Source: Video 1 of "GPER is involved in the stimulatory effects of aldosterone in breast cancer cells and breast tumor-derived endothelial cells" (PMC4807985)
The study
The authors treat SkBr3 human breast cancer cells and endothelial cells from human breast tumours with aldosterone, and test what the mineralocorticoid receptor and the G-protein estrogen receptor GPER do in the response, using gene silencing, inhibitors, binding assays, and proliferation and migration assays.

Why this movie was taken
It is one of a pair of time-lapse movies of live SkBr3 cells, one with vehicle (ethanol is the aldosterone solvent) and one with 10 pM aldosterone. From the file order this should be the vehicle movie, but no label in the frames confirms the treatment. Single panel, transmitted-light greyscale, no fluorescent marker. Cells were in medium with 2.5% charcoal-stripped serum at 37°C and 5% CO2. Stated timing: one image every 10 min for 24 h, shown at 10 images per second; the file has fewer distinct images (about 48) than this implies, so the exact interval is unsure. No clock is printed. Scale bar 100 µm.

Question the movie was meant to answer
How do SkBr3 cells behave over the recording, and does their number change?

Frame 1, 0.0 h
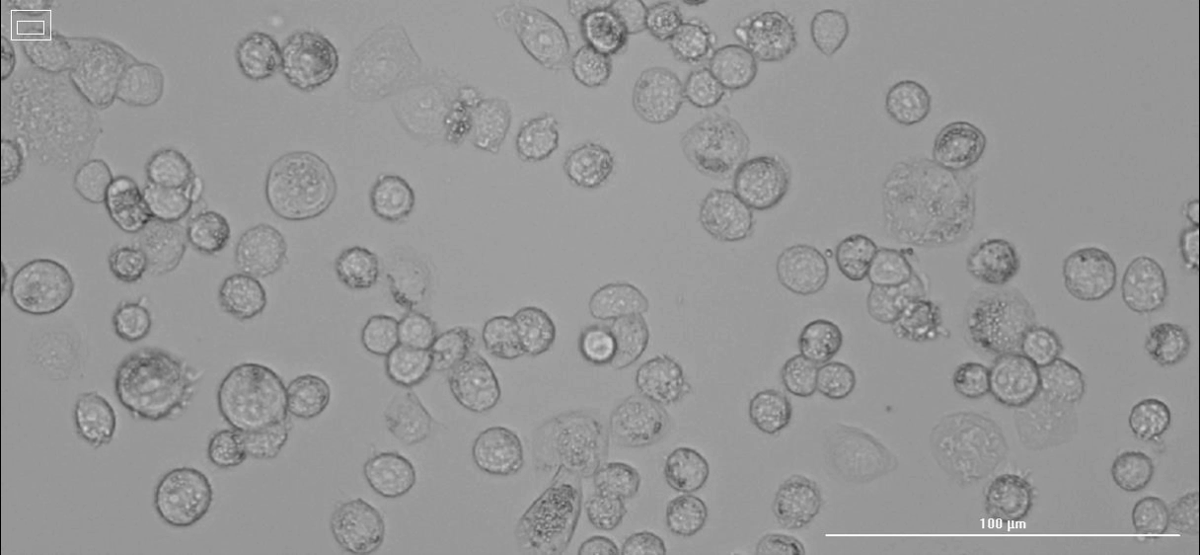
SkBr3 cells are HER2-amplified human breast cancer cells that lack classical estrogen receptor but carry GPER. From other work, they also lack E-cadherin through a homozygous CDH1 deletion (PMC2361216), so they probably hold to each other loosely, and HER2 signalling through ERK and PI3K drives their growth. Charcoal stripping removes most steroids from the serum, and the low serum limits growth factors. If this is the vehicle movie, as the file order suggests, it shows how the cells attach, move, divide and die without added aldosterone, the baseline for judging any MR- and GPER-dependent response.

At the start the population is sparse, roughly a hundred cells with ample free surface, so crowding should not restrict division. Most cells are round, about 10–20 µm across, single or touching in groups of two to five. A few have flattened into thin, low-contrast sheets 25 µm or more wide, and some are elongated, so the substrate does support spreading. The round majority is probably weakly attached or recently plated; roundness alone does not mark mitosis, and I see no clear metaphase plate. Some cells are densely granular or have blebbed, ragged edges, as in the cluster in the close-up, which may reflect stress, early death or active membrane protrusion. Later frames are needed to separate these.

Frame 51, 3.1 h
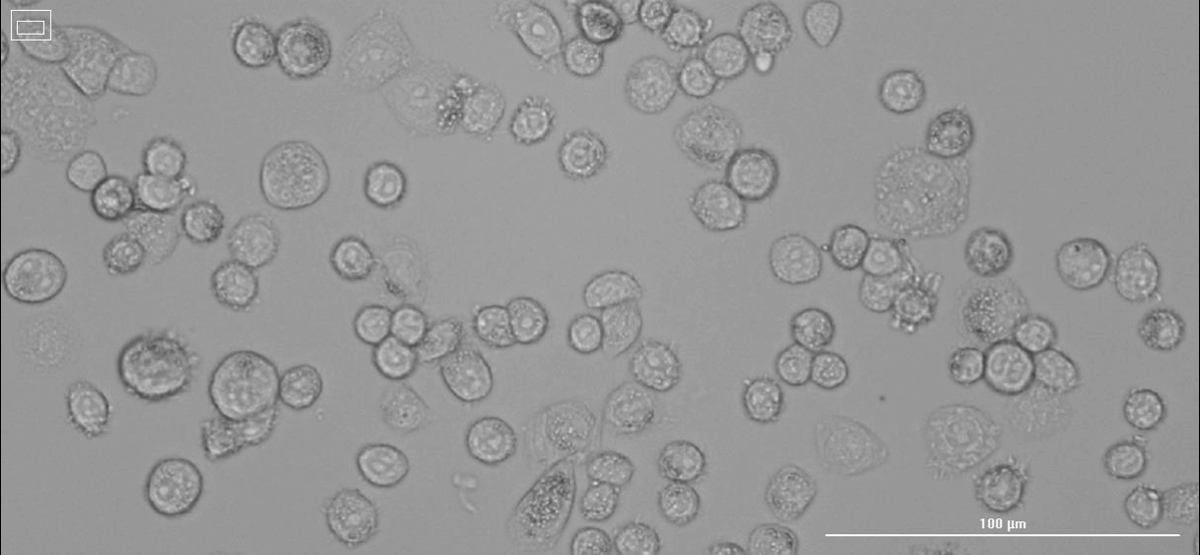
Most SkBr3 cells stay anchored but do not spread or travel. Nearly all the round cells and their small clusters keep their places and neighbours over 3 h, so the round majority is attached, if only over a small area, and not loose as I suspected. A minority really is unattached: single round cells turn up in open gaps in one image and are gone by the next, too fast for crawling, so they are probably drifting in the medium. One small cell above the large ruffled cell has also left its place by 0.6 h, probably by detaching. This traffic alters the cell count without division or death.

The large ruffled cell is the exception among the big cells: it keeps reshaping its fringe, smoother at 2.0 h and rough again later, and shifts about 3 µm at a time, narrowing the gap to its large neighbour from about 10 to 6 µm. That favours living, actin-driven membrane activity, though rolling of a weakly attached cell could move it too. One granular cell in the right-hand cluster carries rounded blisters and, by 3.1 h, a long finger. Below the large neighbour, a small cell and a flattened one pull into an angular pair, suggesting tension on their adhesions. I see no clear division.

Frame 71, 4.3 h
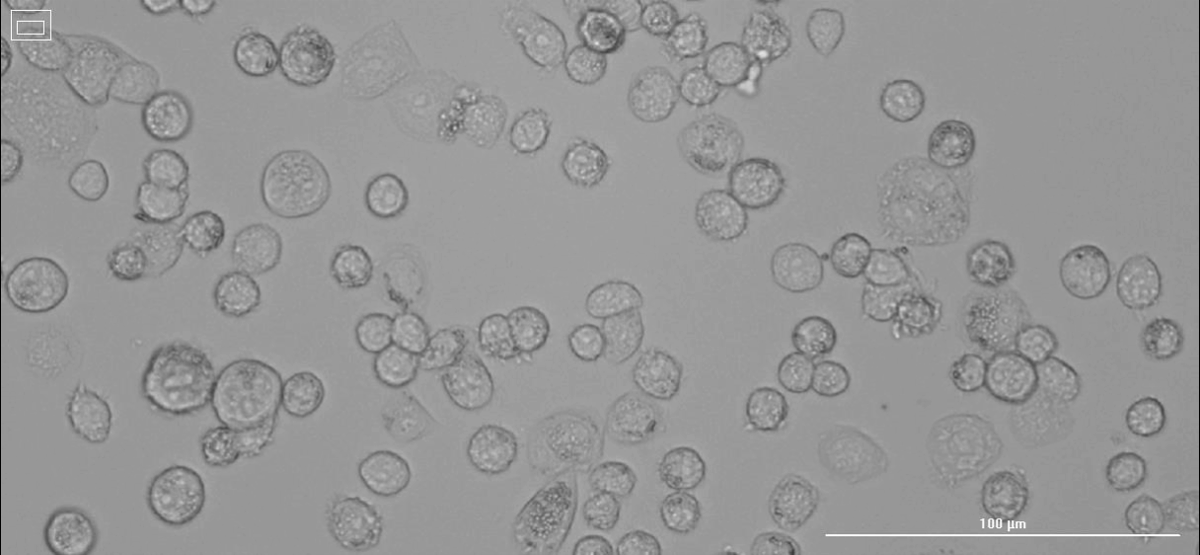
SkBr3 adhesions are being remodelled on a mostly stationary population. In the small cluster at upper left, one round cell leaves between 3.7 and 4.3 h. Its dark link to its neighbour disappears and a ragged tag remains at the contact site, so a weak adhesion or tether probably gave way, consistent with the loose contacts expected without E-cadherin. A round cell appears nearby, but I cannot tell whether it is the same one. Other round cells show up briefly in the gaps and vanish, so drift still distorts any count.

The large ruffled cell does the reverse, closing the last 5–6 µm until it touches its large neighbour, probably by slow crawling, though a passive roll is possible. Its fringe shortens. A pale central zone with a bar-like structure, present in earlier images too, is still there; it could be a mitotic plate, but its persistence over hours without a furrow makes the nucleus more likely. The small cell in the angular pair beneath has rounded up, suggesting its tension was released. No cell has clearly divided.

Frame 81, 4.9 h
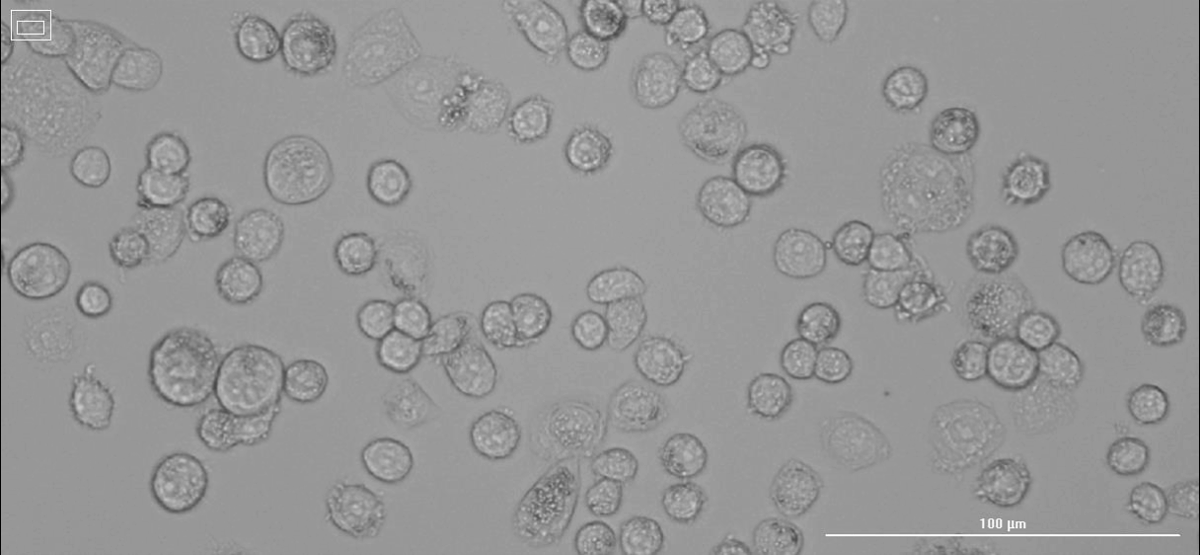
Attached SkBr3 cells keep reshaping their edges while unattached ones change places. Two round cells leave, one near the upper-left cluster and one at the lower left. Two round cells appear in formerly empty gaps, one strongly spiked, so exchange can occur with little net change in number. The upper-left cell is the one I suspected of having left the cluster; its disappearance suggests that it was drifting or barely attached. I cannot match departures to arrivals.

In that cluster the remaining pair stays together, but its ragged contact tag shrinks, so the leftover adhesion material or membrane is probably being retracted or shed. The large ruffled cell stays against its neighbour with a shorter fringe. Its bar is no longer distinct and it has not divided, which weakens the mitotic-plate reading. A broad flattened cell at right becomes rounder in outline without clearly losing area, probably by redistributing its lamella rather than detaching. I see no clear division or death.

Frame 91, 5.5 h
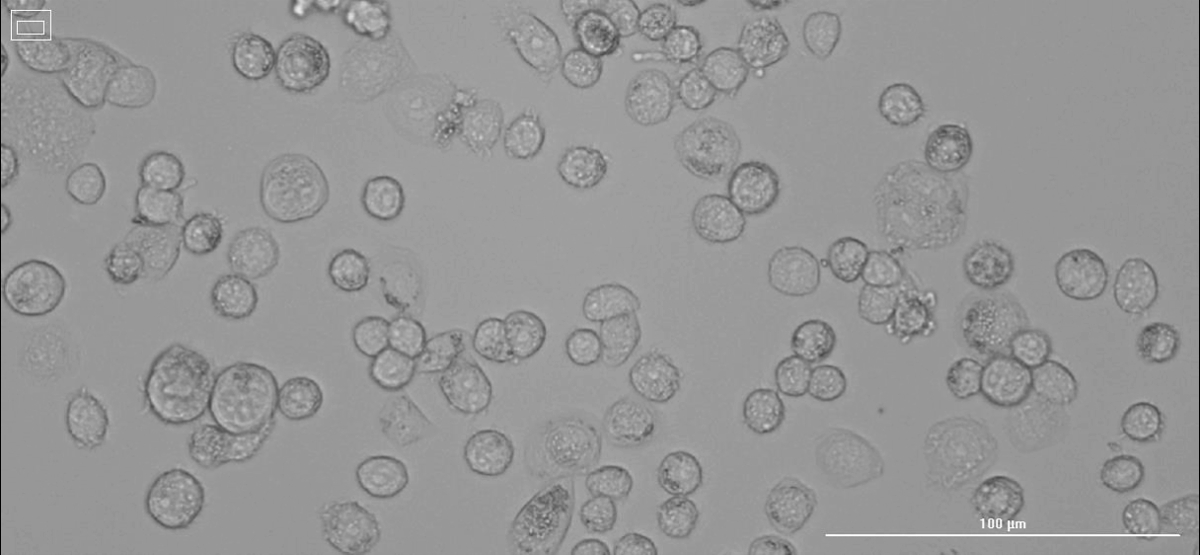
One SkBr3 cell in the right-hand cluster renews its blebs. It has carried blisters since the first images; at 4.9 h its edge was mostly thin, sheet-like and hair-like protrusions, and now discrete round blisters of about 3 µm again ring a granular body. Blebs form when actomyosin pressure pushes out membrane that has come loose from the cortex. That it swings between ruffles and blisters over hours favours sustained or reversible stress blebbing; early apoptosis remains possible until the cell fragments or recovers. Its rounded neighbours stay intact and in contact, so the activity is confined to one cell.

The strongly spiked cell that arrived at 4.9 h has gone, supporting the view that it was drifting. Elsewhere, the isolated ragged cell at lower left becomes a smoother oval, so a ragged fringe need not lead to blebbing or death. Clumped, blebbed material lies at the top edge where little was visible at 4.3 h; it is probably floating remains of dead cells. No cell has clearly divided.

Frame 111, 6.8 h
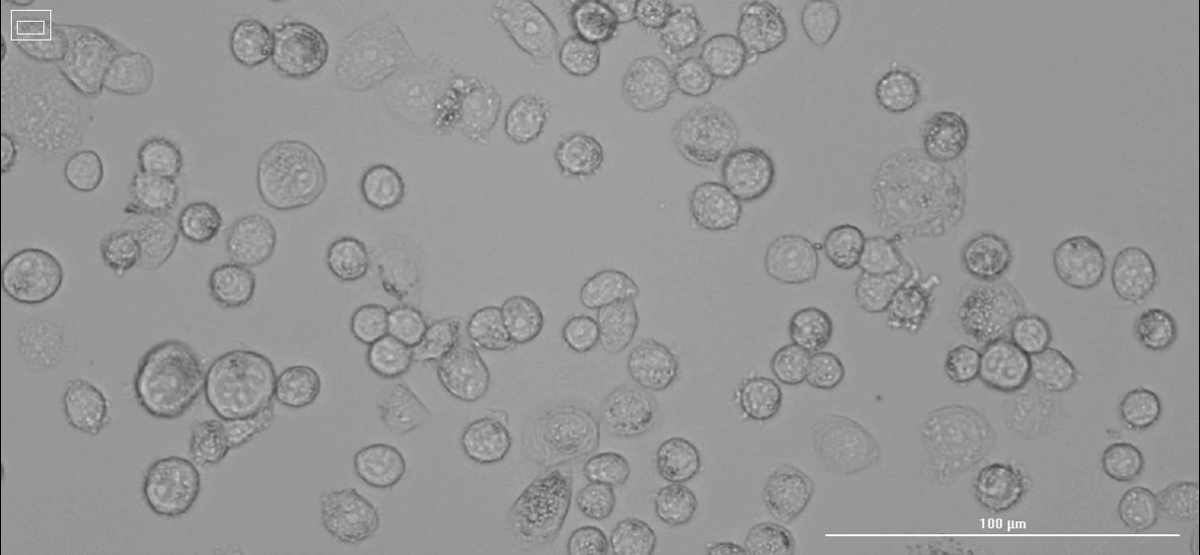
Unattached SkBr3 cells keep passing through while the anchored population stays in place. At 6.2 h several round cells, including a bright, out-of-focus pair probably floating above the attached layer, occupy former gaps; by 6.8 h they are gone. A single-time count would mistake this traffic for growth.

The large ruffled cell loses most of its fringe and becomes smoother, with a broad pale interior replacing the bar. It stays single, further weakening the mitotic-plate reading and favouring a nucleus changing shape or focus. Beneath its large neighbour, the flattened cell of the angular pair narrows while the small cell stretches away from it, so tension has probably returned.

Near the dark granular debris at the top, a pale, already flattened cell keeps changing its outline, rounder at 6.2 h and narrower with fine spikes at 6.8 h, so its margin is being remodelled without lasting spreading. The blebbing cell keeps its protrusions, one drawn out into a bent finger, without fragmenting or recovering, so early apoptosis remains unproven. No cell has clearly divided.

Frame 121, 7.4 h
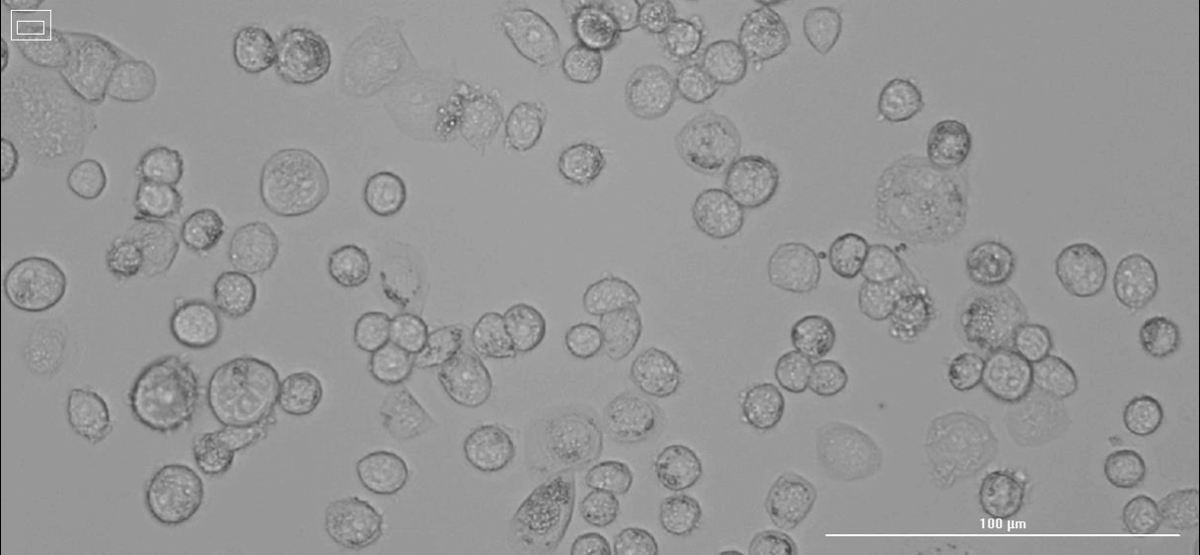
The SkBr3 cells keep remodelling their edges, and a large-cell contact gives way. The large ruffled cell separates again from its large neighbour, opening a gap of a few micrometres as its fringe regrows, so that contact was temporary and probably weakly adhesive. A slight passive roll could also have opened the gap. It remains single, with no plate or furrow. Beneath the neighbour, the small stretched cell rounds up, but it does not return to its flattened partner: it sits about 1 µm farther away, toward the large oval cell below, while keeping its contact with the partner. It has probably released part of its adhesion on the partner's side.

In the right-hand cluster, the blebbing cell loses its most prominent outward blisters but stays granular and ragged. That partial retraction weakens the early-apoptosis reading and favours reversible blebbing, although death is not excluded. Several isolated spiky cells also become smoother.

A smooth round cell appears in the gap above the large pair. The round cell beside it keeps its size, so this is probably a drifting cell that arrived, not a daughter. I see no clear division or death.

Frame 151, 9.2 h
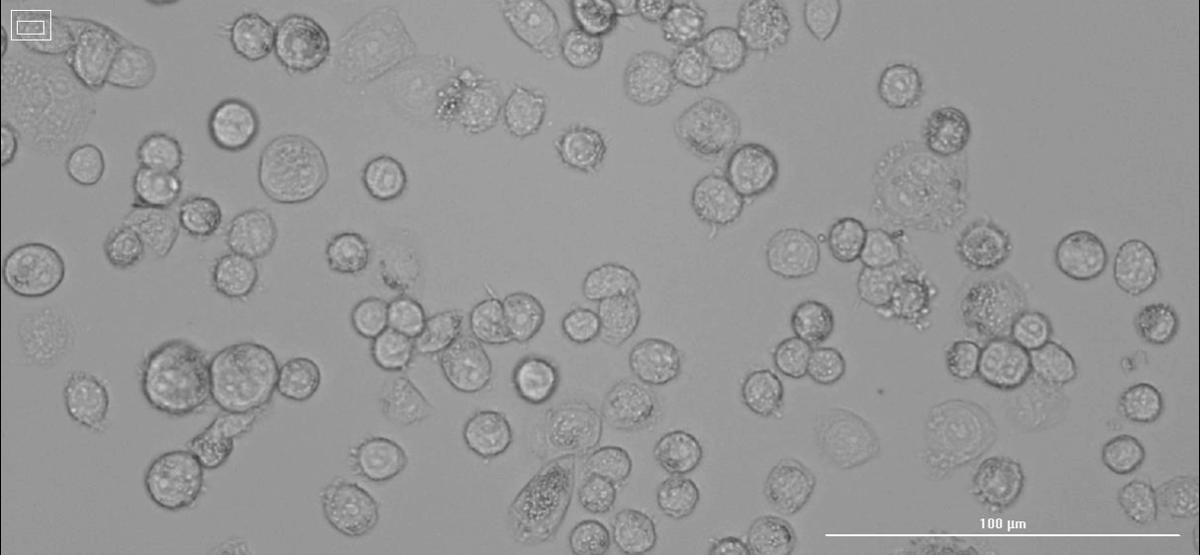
The anchored SkBr3 population holds its places while loose cells and fragments pass over it. The smooth round cell above the large pair is gone by 8.0 h, confirming that it was a drifter and not a daughter. Another visitor settles over the thin, granule-marked flat cell at 8.6 h and has left by 9.2 h, with the flat cell still in place beneath, so the contact did not hold. Two more round cells now occupy former gaps. Small clumps of blistered material also appear and move on, probably debris from cells dying somewhere in the dish.

The large ruffled cell again touches its large neighbour, its fringe shorter and its outline smoother, so this weak contact is reversible. Beneath them, the small cell of the angular pair reaches the large oval cell by 8.6 h and now bridges it and its flattened partner, so an anchored cell can gain a neighbour by slow movement over a few micrometres. Several isolated round cells become spikier, probably through actin protrusions or retraction fibres, though focus could exaggerate this.

The blebbing cell carries prominent blisters again by 8.0 h and keeps them, so its earlier retraction was not recovery; apoptosis and sustained stress both remain possible. I see no division.

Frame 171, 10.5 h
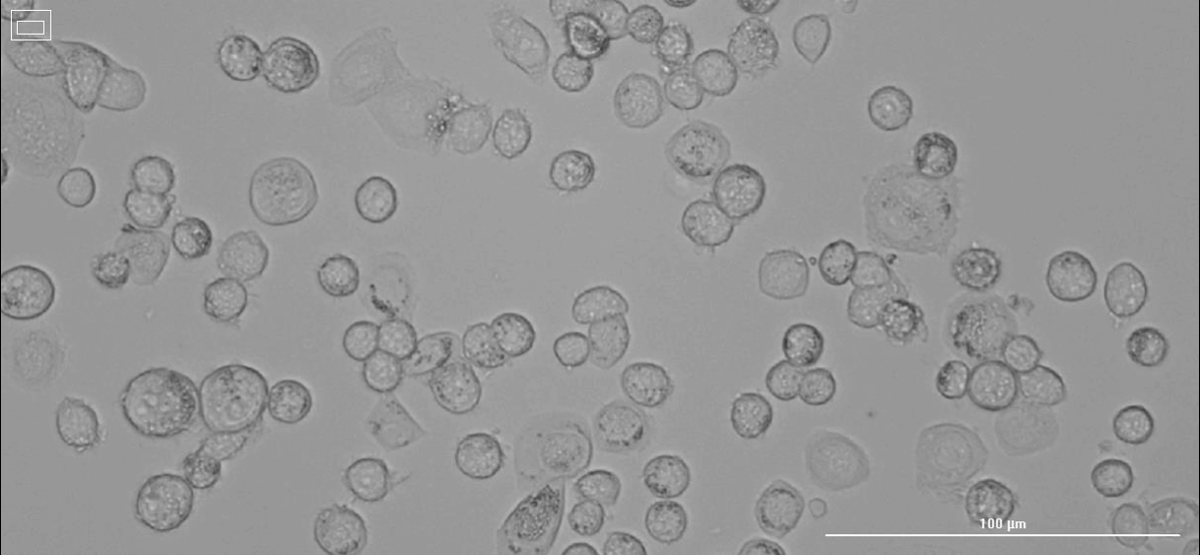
The anchored SkBr3 cells hold their places and neighbours, while loose cells keep passing. The two round cells that had occupied former gaps at 9.2 h are gone by 9.8 h, and another appears in the central gap at 9.8 h and has left by 10.5 h, so these changes say nothing about growth.

In the upper-left pair, a short beaded strand projects from the contact at 9.8 h and is only a small tag by 10.5 h. It is probably a membrane tether or retraction fibre being pulled in, though trapped debris could look similar.

The large ruffled cell stays smooth and pressed against its neighbour, so this contact now lasts longer, without fusion or division. The blebbing cell loses many outer blisters and looks more compact, but stays dark and granular. Recovery and the condensation of a dying cell both remain possible.

Dark granules sharpen in many cells at once, which probably reflects a focus shift rather than a shared vesicle response. I see no division.

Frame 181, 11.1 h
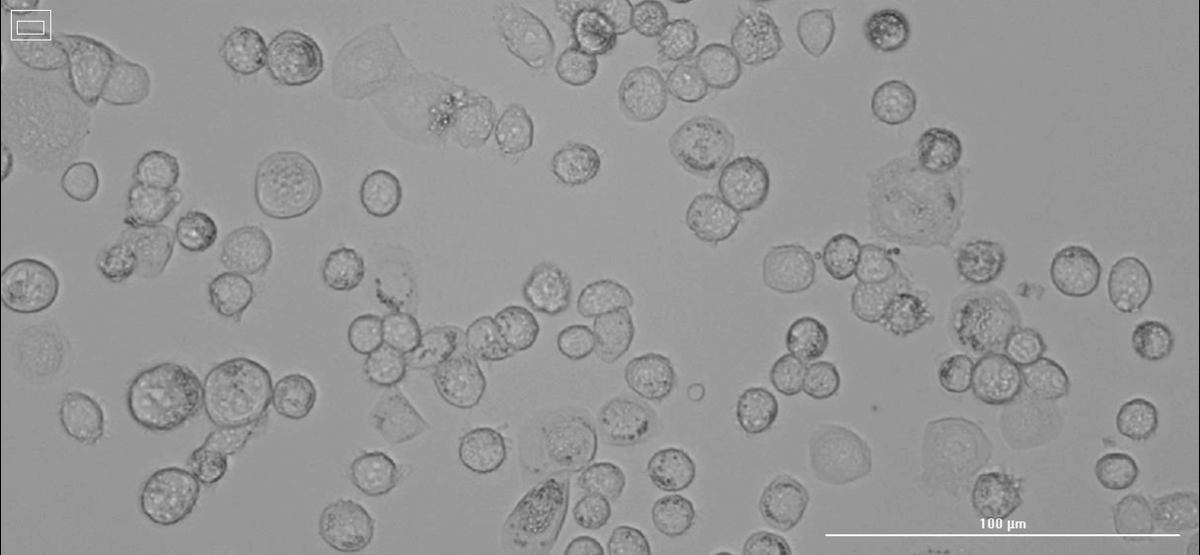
Loose SkBr3 cells again enter the field while the anchored population keeps its places and contacts. Two full-sized, dark, granular round cells now occupy former gaps, one near the top and one beside the central cluster. Neighbouring cells have not shrunk or split to produce them, so they are probably drifters rather than daughters. Whether either attaches depends on whether it stays. The small smooth vesicle near the lower edge is gone and a similar one lies in a gap farther up, probably a drifting bleb or piece of debris.

The large ruffled cell regrows a short fringe on its free side but keeps touching its neighbour, so protrusive activity resumes without breaking the contact. Below them, the small cell of the angular pair becomes rounder and smoother, suggesting lower tension. Several other round cells bristle more, probably through actin protrusions, though focus may contribute.

The blebbing cell remains ragged and granular without fragmenting, so its fate is still unresolved. I see no division.

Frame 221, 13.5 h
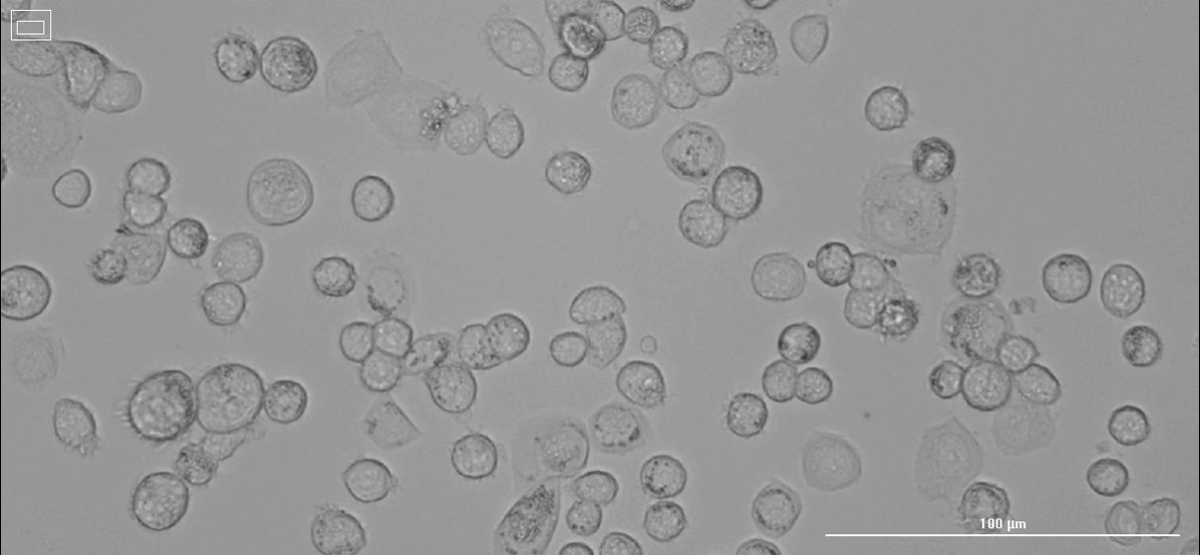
Most anchored SkBr3 cells keep their places and contacts, but one retracts, and the loose cells do not settle. The two round cells that arrived at 11.1 h have gone by 11.9 h, so neither attached. Another small round cell shows in the central gap at 12.3 h and in a different position at 13.1 h, then is gone by 13.5 h; bright, out-of-focus bodies come and go similarly. The small vesicle behaves differently: it lies beside a cell pair from 11.9 h onward, probably caught on the substrate or on cell surface material.

At the lower right edge of the field, a flattened cell pulls in its margins between 12.3 and 13.5 h and becomes a compact, granular, nearly round body still touching its neighbour. That probably reflects contraction as adhesions let go; rounding before mitosis would look similar at first, but no furrow is seen.

The large ruffled cell stays pressed to its neighbour, smooths by 12.3 h, then grows fine hair-like projections on its free side by 13.5 h, probably actin-based filopodia or retraction fibres. In the angular pair, the small cell extends toward its partner and looks fuller and more ragged, while the partner becomes paler and flatter, suggesting shifting adhesion rather than growth. The blebbing cell is still compact and has not fragmented. I see no division.

